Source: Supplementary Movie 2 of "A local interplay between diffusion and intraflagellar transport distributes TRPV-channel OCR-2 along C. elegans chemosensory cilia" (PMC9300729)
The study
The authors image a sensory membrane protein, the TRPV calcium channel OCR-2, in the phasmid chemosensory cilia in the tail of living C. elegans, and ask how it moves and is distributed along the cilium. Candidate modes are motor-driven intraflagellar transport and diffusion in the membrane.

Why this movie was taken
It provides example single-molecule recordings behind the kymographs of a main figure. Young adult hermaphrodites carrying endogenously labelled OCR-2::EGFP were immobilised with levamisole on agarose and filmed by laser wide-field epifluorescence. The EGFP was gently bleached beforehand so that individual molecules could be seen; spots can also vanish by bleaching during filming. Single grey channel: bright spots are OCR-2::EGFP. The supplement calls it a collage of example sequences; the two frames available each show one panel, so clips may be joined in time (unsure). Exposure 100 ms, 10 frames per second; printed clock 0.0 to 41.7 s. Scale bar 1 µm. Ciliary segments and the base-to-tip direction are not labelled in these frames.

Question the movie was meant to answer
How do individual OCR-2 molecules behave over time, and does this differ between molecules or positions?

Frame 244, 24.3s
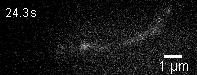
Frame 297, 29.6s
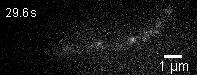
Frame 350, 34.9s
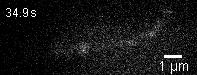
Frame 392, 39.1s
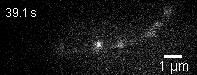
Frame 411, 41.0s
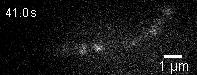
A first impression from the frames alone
Two tipward runs give way to retention at the same mid-cilium location. Frames and notes show one run at 1.3-1.5 µm/s (28.1-29.7 s) that stops just beyond its 29.6 s position, with a compact signal held there until 33.1 s. A second run at 1.1 µm/s (32.0-33.9 s) merges with that held signal. No clear directed run is seen beyond it. Established knowledge: in C. elegans chemosensory cilia, doublet microtubules give way to singlets about this far along, and kinesin-II hands over to OSM-3 alone. Inference: OCR-2 may be released or exchanged near that boundary, so its transport mode would depend on axoneme structure.

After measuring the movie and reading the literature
Channel ride ends in a mid-cilium hold
In one recording, one of two fast rides towards the cilium tip is followed by a spot that sits almost still for 2.5 seconds, but that place is about 2 µm past the structural boundary proposed as the cause, and the source paper already plots the same track.

The tests that would decide the cause could not be run: there is no train, motor or border marker, and only one usable clip. What follows describes one cilium.

OCR-2 is a membrane channel that can ride motor-driven trains along the sensory cilium or wander in its membrane. The first reader saw two tipward rides end at one mid-cilium place and proposed that the change from doublet to singlet microtubules releases the cargo.

Both rides are real. One runs at 1.42 µm/s from about 2.7 to 4.8-5.0 µm, the other at 1.05 µm/s; both exceed a null that keeps the local time correlation. One of the two is followed by a hold: from 30.7 to 33.2 s a compact spot stays at 4.95 µm with a spread of 0.08 µm, where there was almost no signal earlier.

Retention of the second rider is not shown. It meets the held track near 4.5 µm, after that track has begun to drift baseward. The brightness afterwards is well short of the sum, though slightly above the hold alone, so a contribution cannot be excluded. A short gap separates the first ride from the hold, so their identity is probable rather than shown. A faint streak further out does not exceed the stricter null, so the reader's "no clear run beyond" stands.

Position speaks against the boundary for these events. In the authors' coordinates the first ride starts beside the proximal-distal border, and its hold is about 2 µm beyond it; neither of the two rides ends at the border. One count goes the other way: two of the four dwells of the long track, and one slower tipward segment, do lie near the border. A weaker border effect is therefore unlikely but not excluded.

The likeliest reading is ordinary: the channel leaves a train in the distal segment, is hindered there, and later moves baseward. Detachment is inferred, and whether the place is random is untested. A pausing train remains possible, but reported dynein pauses last at most 1 s.

The source paper shows this clip in Fig. 2a, plots the track in Fig. 3a, and reports directed bouts mixed with subdiffusion in the distal segment from 185 trajectories. Mammalian ciliary receptors attach transiently, without spatial determination, and IFT dynein turns have no hotspot. All that is left is a stop-position map, which I did not find in the paper.

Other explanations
1. Release or motor exchange at the doublet-singlet border: about 8% (raised on recheck). For: 2 of 4 dwells and one slower tipward segment end within about 0.2 µm of it. Against: 0 of the 2 claimed runs end there; run 1 starts beside it and its hold is about 2 µm beyond. Kinesin-II handover is reported as gradual and just beyond the TZ. Untested: no border or motor marker.
2. Paused train still carrying OCR-2: about 15%. For: IFT dynein pauses in 14% of anterograde tracks (26 of 182). Against: those last 0.71 s on average, 1 s at most, against 2.5 s here. A reviewer raised motor pausing; the authors replied that such pauses mostly average out at their frame rate.
3. Identity swap, the held spot being another molecule: about 12%. For: the gap. Against: the position continues and the authors linked it; the streak that would carry run 1 onward is not above the strict null.
4. Artefact: under 3% for the runs and hold. Splices only at frames 98 and 244, no repeated frames; place nearly empty earlier.

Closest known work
PMC9300729 (source, opened): the same recording and track. Left over: only the unmapped stop positions.
PMC3736543 (opened, passages): SSTR3 and Smoothened in mammalian cilia alternate diffusion with short directed bouts; attachment "transient and stochastic rather than processive or spatially determined". Same behaviour, other organism and receptors.
PMC5331336 (opened, passages): single IFT dynein in phasmid cilia pauses and turns, with no anterograde-to-retrograde hotspot. Same cilia, a motor rather than a membrane channel.
PMC11043347 (opened, passages): motors and cargo entering these cilia; puts the handover zone immediately beyond the transition zone. Concerns entry, not distal stops.

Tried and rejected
Frame-shuffled null was too lenient; replaced by circular time shifts per position band, after which runs 1 and 2 survive and the streak beyond 5 µm does not. My earlier statement that the streak weakens the reader's claim is withdrawn. Free-width Gaussian intensities were too noisy; fixed apertures used. Splice and repeat checks. SRB-6 gave no usable stop positions, so its silence is not evidence.

